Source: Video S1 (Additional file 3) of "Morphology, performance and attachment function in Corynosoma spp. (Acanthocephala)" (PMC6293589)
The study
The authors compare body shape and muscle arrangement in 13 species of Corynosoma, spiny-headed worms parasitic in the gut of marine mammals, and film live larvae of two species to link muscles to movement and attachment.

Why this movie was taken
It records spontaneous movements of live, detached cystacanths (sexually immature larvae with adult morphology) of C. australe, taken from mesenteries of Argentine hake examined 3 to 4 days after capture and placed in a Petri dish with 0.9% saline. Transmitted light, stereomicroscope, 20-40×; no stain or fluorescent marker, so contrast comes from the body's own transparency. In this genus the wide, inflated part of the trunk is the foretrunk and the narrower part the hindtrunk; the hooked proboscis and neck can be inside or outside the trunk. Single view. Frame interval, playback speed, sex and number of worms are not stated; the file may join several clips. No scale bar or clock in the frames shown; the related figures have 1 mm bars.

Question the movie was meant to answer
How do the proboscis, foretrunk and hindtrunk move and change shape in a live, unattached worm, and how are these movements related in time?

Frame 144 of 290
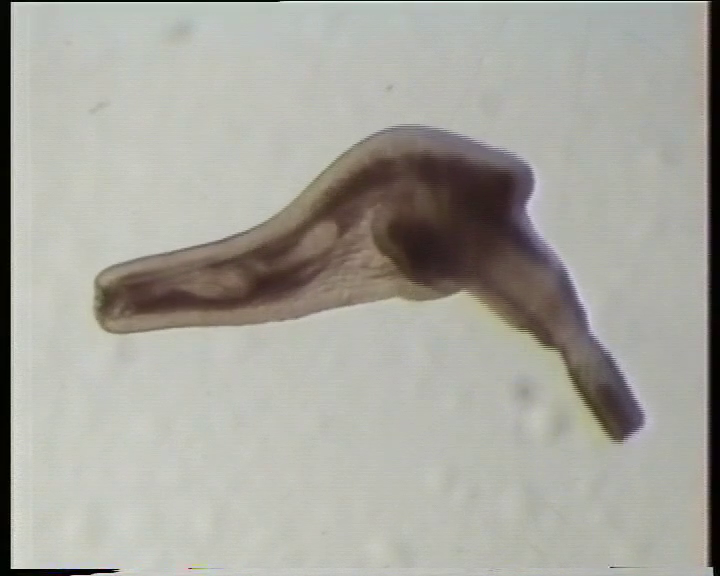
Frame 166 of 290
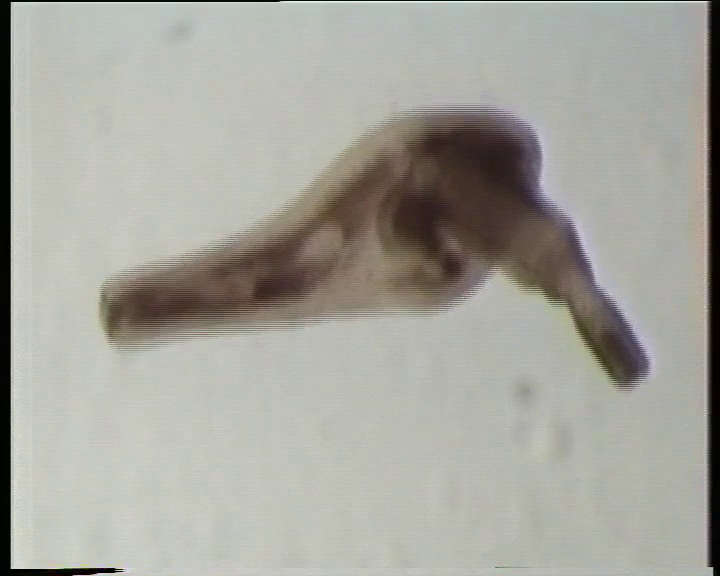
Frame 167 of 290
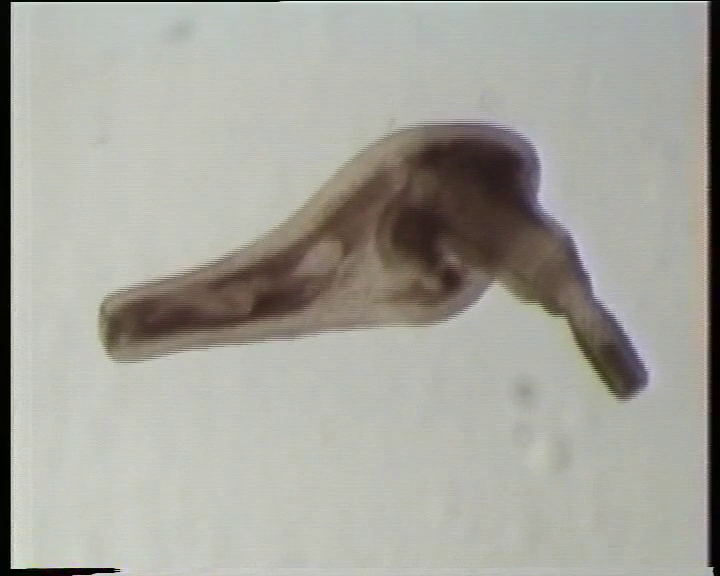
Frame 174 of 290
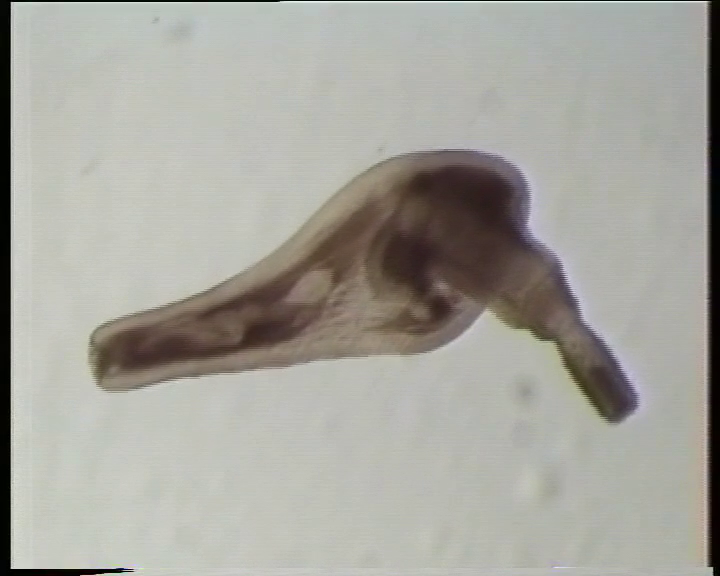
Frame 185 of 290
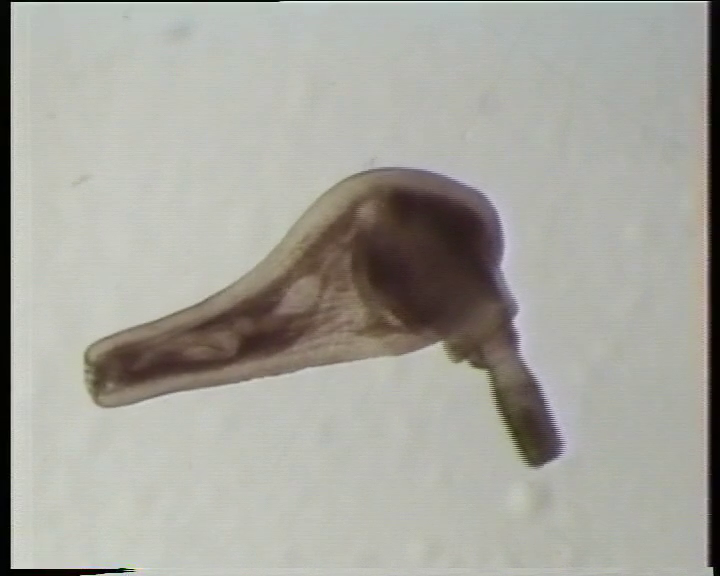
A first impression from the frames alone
Support is withdrawn first and the hooked proboscis second, with a pause between. Seen: the cone shortens and creases (frames 144-166), holds (about 166-182), then gathers into a collar by frame 185 while the proboscis keeps its length; the proboscis shortens only afterwards (frames 190-218). Inference: separate retractor control would let an attached worm haul its spiny foretrunk against the gut while the hooks stay deployed. The order is clear; the muscles responsible are not.

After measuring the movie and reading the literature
Spiny-headed worm pulls in neck before hooks
In 7 of 7 measurable retractions, a free spiny-headed worm larva gathers in the cone of body wall behind its hooked snout before the snout itself begins to disappear, a sequence the source paper already describes and pictures.

What cannot be tested comes first: no muscle is recorded and no worm is attached, so these movies cannot show which muscle acts or whether the movement pulls the body against a gut.

Corynosoma worms hold on with a hooked proboscis and a spiny, inflated foretrunk. Here a free larva pushes its proboscis out on a long cone of body wall and takes it back. The first reader saw the cone go first and the proboscis second, with a pause between.

The order is right. In this movie the cone falls from about 166 to 68 pixels by frame 190 while the proboscis stays at 106-116; the proboscis then drops to about 60 by frame 214, with steady width to frame 212. Across the three C. australe movies, the cone reached half length before the proboscis lost a tenth of its own in 7 of 7 scorable retractions, one of them by only a single sampled step. An earlier automatic measurement gave mixed order in four of these because it jumped between edges; continuous tracking and the frames themselves resolve that. In one stretch the cone never extends, and the proboscis moves from a collar.

Two details are wrong. The hold at frames 157-182 is a slow-down within cone retraction, not a gap between the parts. And the proboscis is covered from its base, its distal pattern unchanged to about frame 200, rather than simply shortening. A true halt with the cone gathered occurs in 3 of 7 retractions, all in the other movies.

The paper already tells this story. It says fluid runs back, neck retractors pull the apparatus in, receptacle retractors carry it deeper, and the proboscis may stay everted or be inverted by its own retractors. Figure 6e-h closely matches this retraction and Figure 7 repeats it; Figure 5 maps the muscles. Pulling the foretrunk to the gut with hooks out is in its Discussion and Figure 9, and its supplement credits the principle to Hammond's frog parasite. Figure 8 and the C. cetaceum movie do not test the order.

One continuous pull folding the softest part first, or two timed sets of muscles, would each give this order. The optional halt favours two steps in some retractions, but the number of worms is unknown and there is no clock. As a finding it is real, repeated and already published; only the measurements and the halt count are added.

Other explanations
The first two are versions of the best explanation; together about 85%.
1. One pull, order set by mechanics (about 50%). For: in this movie proboscis loss follows cone loss without a gap, from the base; 4 of 7 scored retractions show no clear halt. Against: 3 of 7 halt with about 130-138 px of proboscis out; S3 952-1030 slows at 112-116 px.
2. Separately timed muscles: neck retractors, then receptacle or proboscis retractors (about 35%). For: those halts; the proboscis moving while the collar stays gathered in S3 about 202-370; distinct muscles in the anatomy. Against: no muscle action is seen and 4 of 7 have no clear halt. Deciding test, muscle recording or selective block, cannot be run here.
3. Passive fluid return alone shortening the cone (about 10%). For: backflow begins around the early slow phase, and the authors describe it as passive. Against: it does not readily account for the fast gathering at 185-196.
4. Tilt, focus or splice artefact (under 5%). For: jolted frames 166-167 and 172. Against: steady proboscis width, continuous pose, 7 of 7 repetition.

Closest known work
PMC6293589 (the source; opened): same movies, sequence and proposed function. Left as new: only the length measurements and the count that a halt is optional (3 of 7). Its Additional file 1 (opened) summarises Hammond on Acanthocephalus ranae: neck retractors pull the presoma and foretrunk wall in while the proboscis stays everted, and pull the foretrunk to the gut when attached; same idea, another species with an unspined trunk. Hammond's originals were not found and not read. Seven searches returned no other performance study of acanthocephalan retraction among the titles and openings shown. PMC5863374 (C. cetaceum reproductive inequality) was seen only as an abstract, not opened; it is not about movement.

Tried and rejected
Magnification change: rejected, proboscis width steady. Splice at 166-167: pose continuous, lost time not excluded. Tip inversion as the cause of shortening to frame 200 in this movie: not supported. A check's automatic dark-core boundary jumped between edges and was dropped. A check's lengths were clipped at 300 px. A check's neck finder jumped and gave reversed or mixed order at some thresholds in four S2/S3 retractions; replaced for ordering by continuous tracking in a check, which agrees with the frames. My first submission said 3 of 6 retractions in S2 and S3 had no halt; a check keeps that and adds this movie, 4 of 7.

